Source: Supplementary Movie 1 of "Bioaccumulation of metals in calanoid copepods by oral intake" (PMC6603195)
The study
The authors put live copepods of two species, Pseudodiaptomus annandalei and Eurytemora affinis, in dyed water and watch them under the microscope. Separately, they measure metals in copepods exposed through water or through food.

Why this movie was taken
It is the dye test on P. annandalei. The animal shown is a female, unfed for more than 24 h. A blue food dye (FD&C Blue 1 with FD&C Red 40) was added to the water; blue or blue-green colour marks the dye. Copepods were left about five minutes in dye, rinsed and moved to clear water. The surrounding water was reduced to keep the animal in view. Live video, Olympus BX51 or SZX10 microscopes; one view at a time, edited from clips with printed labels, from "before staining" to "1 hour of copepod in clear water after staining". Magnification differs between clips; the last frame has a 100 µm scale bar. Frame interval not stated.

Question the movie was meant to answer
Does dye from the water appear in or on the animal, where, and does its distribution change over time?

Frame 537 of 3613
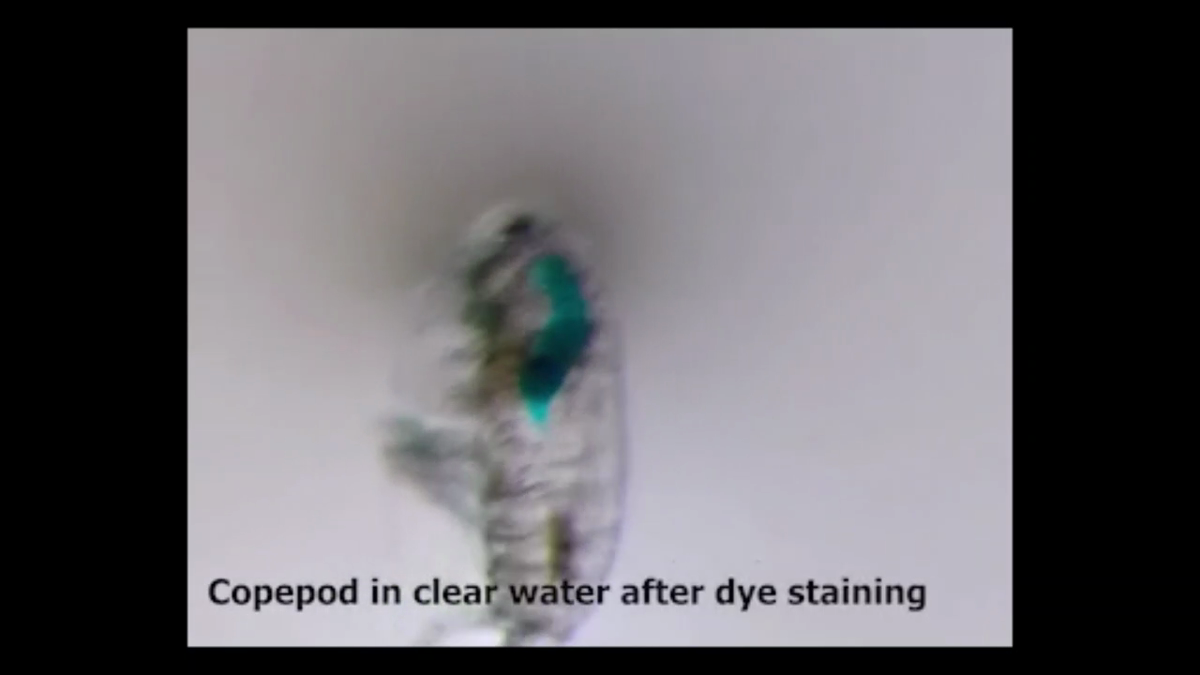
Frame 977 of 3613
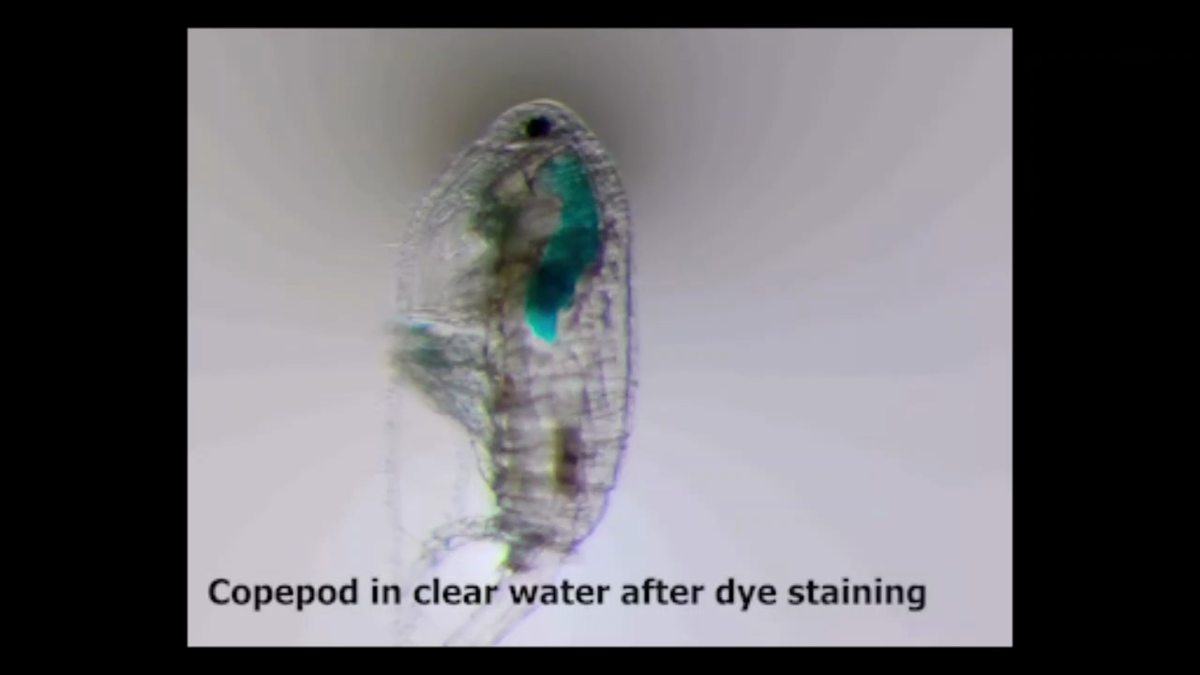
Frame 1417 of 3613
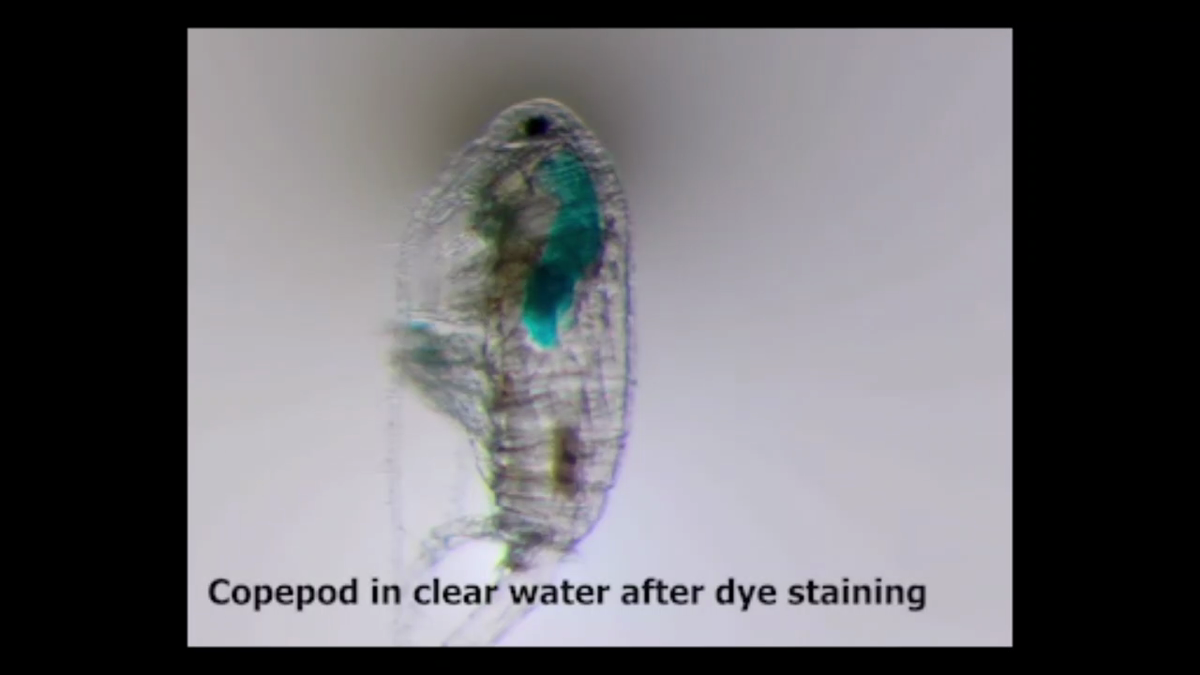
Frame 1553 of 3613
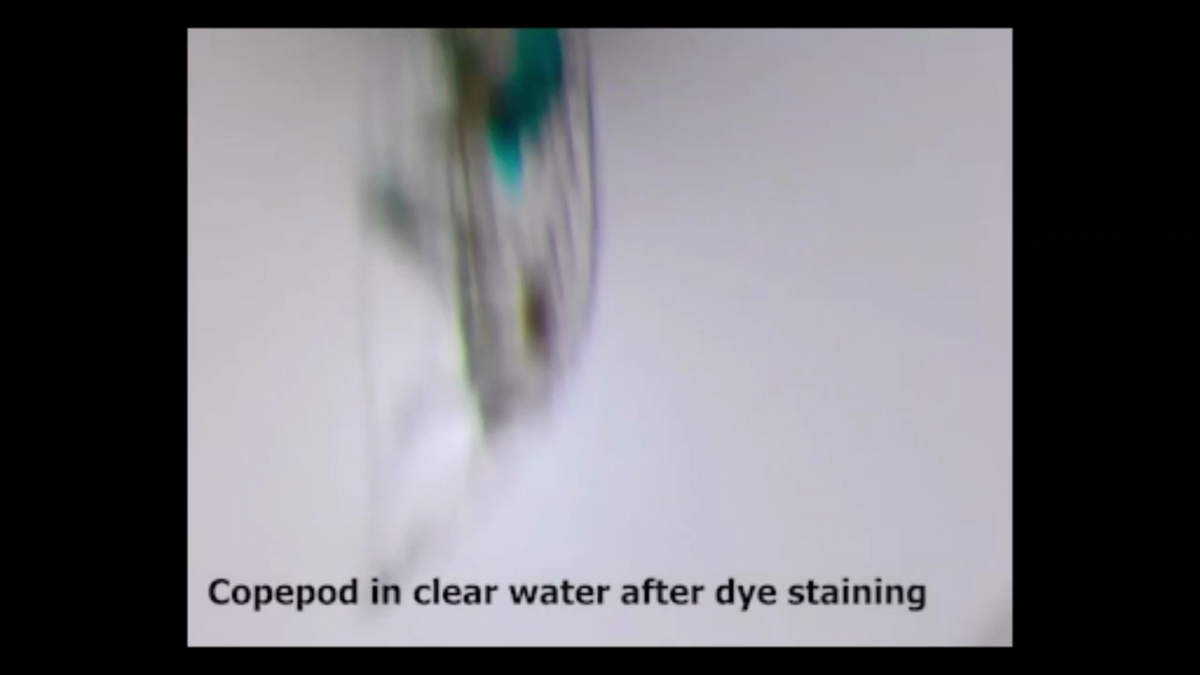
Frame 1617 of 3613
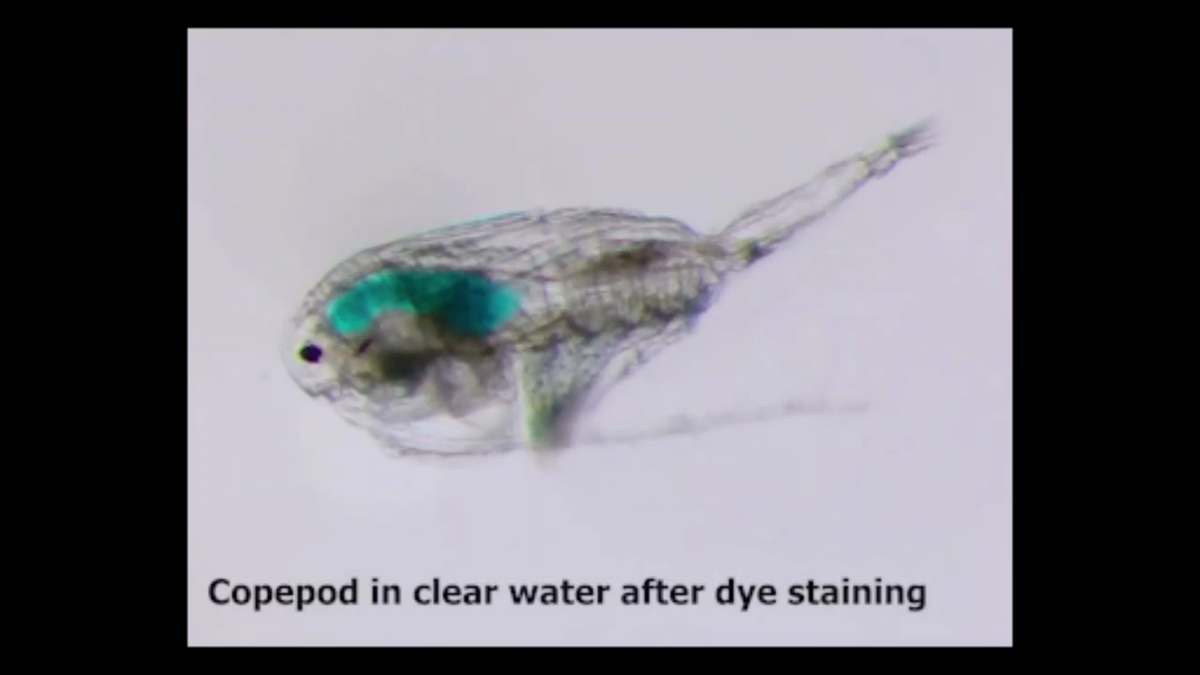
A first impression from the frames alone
A dark dyed zone stays at one gut position while paler fluid moves past it, and is the only dyed zone left at one hour. Seen: the darkest dye lies just ahead of the pale tip (537-1417), stays near mid-trunk when paler fluid fills the rear gut (2057-2198, 2997-3185), is compact in side and lengthwise views (3193-3397), and a mottled, dark-edged band remains close to this place at one hour (3497). Known: the middle midgut of other calanoids contains large vacuolated cells. Inference: a fixed wall region may bind or take up dye, so part of the signal may be epithelial rather than free fluid. This could be a site where waterborne solutes are retained. A thicker lumen, trapped residue or overlapping mouthpart tissue could also darken it, and cuts leave identity and exact position uncertain.

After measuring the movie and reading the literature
Swallowed dye lingers at one gut spot
After a copepod drinks blue dye, one short stretch of its midgut stays darkest while dyed fluid flows past, and in the one-hour view it is the only part still clearly blue; dye sticking to or entering the gut wall there, as the authors proposed, is likely but not proven.

The test that would decide whether the dye is inside gut cells (sections, optical slices or a tracer chase) cannot be run on this film. What can be tested is whether the dark zone is real and stays put. It is and it does.

A copepod that has drunk dyed water and returned to clear water does not lose colour evenly. One short stretch of midgut, a little under two fifths of the way from eye to tail joint, is the darkest dyed part in 14 of 14 frames from all 6 clips that could be registered. The unstained animal has almost no blue by this measure. Twice paler dye runs back to the rear gut, and twice the dark zone keeps its place. In the first passage the front pool falls from 0.65 to 0.24 while the zone goes 0.89, 0.71, 0.86. In the one-hour clip only this place is clearly dyed, 0.32 against 0.02-0.03 fore and aft, in patches tens of micrometres across. Whether that is the same animal is unknown.

Several results count against a simple story. In the first clip the zone barely exceeds the front pool (1.22 against 1.17). In frames 2850-3186 it fades by about half and ends hardly darker than rear-gut dye, so a fixed place is shown but a fixed amount is not. In the lengthwise view its greater width could nearly explain its darkness; in side view it cannot. In E. affinis only 1 of 5 frames, at four and a half hours, has spots near this place; the four earlier ones show no fixed zone.

The likeliest reading is dye on or in the gut wall, perhaps in the vacuolated cells that define a midgut region in Acartia. That is inference. Dye caught in mucus or lining membrane remains a serious rival. Retention of metals here is untested; the paper's metal data are whole-animal values.

The authors already report this. They attribute the concentrated dye to adsorption by the gut epithelium, circle the patches in Fig. 2b, show the one-hour band in two animals in Fig. 4a, and compare it with algal pigment in Fig. 5. What I did not find stated is the fixed position during fluid passage and the late E. affinis spots. The work supports part of a published claim; it is not a new finding.

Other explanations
1. Dye in mucus, lining membrane or residue caught in a gut recess (about 25%): fits the fixed place, the patches and the partial fading; food dyes of this kind usually cross membranes poorly (general knowledge). Contractions that fail to shift it argue weakly against it. Not separable from wall dye here. 2. Wider lumen alone (about 5%): zone 1.4-1.6x wider, nearly enough in the lengthwise view; not enough in side views, nor after neighbouring gut has cleared. 3. Water withdrawn through the wall, concentrating dye in fluid (about 4% alone): the paper cites this; free concentrated fluid should move with the passages. 4. Overlap with mouthparts or old pigment (about 1%): unstained index at most 0.08. Camera: the red floor flattens the early zone and would hide, not create, it.

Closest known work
Nearest, opened: PMC6603195 itself, with the same observation and the same epithelial reading; left over is only the measurement (fixed at 0.35-0.40 during 2 fluid passages) and the late E. affinis spots. PMC13262048 (opened, keyword passages): live Acartia imaged by two-photon; a midgut B-cell region has its own signal and swells with feeding; tracer is soot, and fixed retention of dissolved dye is not reported in those passages. PMC5957050 (opened, keyword passages): Oithona gut chitin, highest at the anterior midgut lining membrane; relevant to the residue rival. Fox's Daphnia dye work: known only as quoted in PMC6603195, not opened. PMC4131140 (not opened, abstract only): gold particles in Daphnia.

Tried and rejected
Prior pigment or mouthpart overlap: rejected by the unstained control. Dark zone carried with fluid: rejected in 2 of 2 passages. Landmark error or restricted search window as the cause: rejected by open search with jitter, which also replaced the failed eye placement at 2843 in a check. Width alone: rejected for side view only. Constant dye content: not supported, because the zone fades in 2850-3186 and red pixels are clipped. E. affinis as a full repeat: rejected, 1 of 5 frames. A check failed on negative values and was redone as a check.

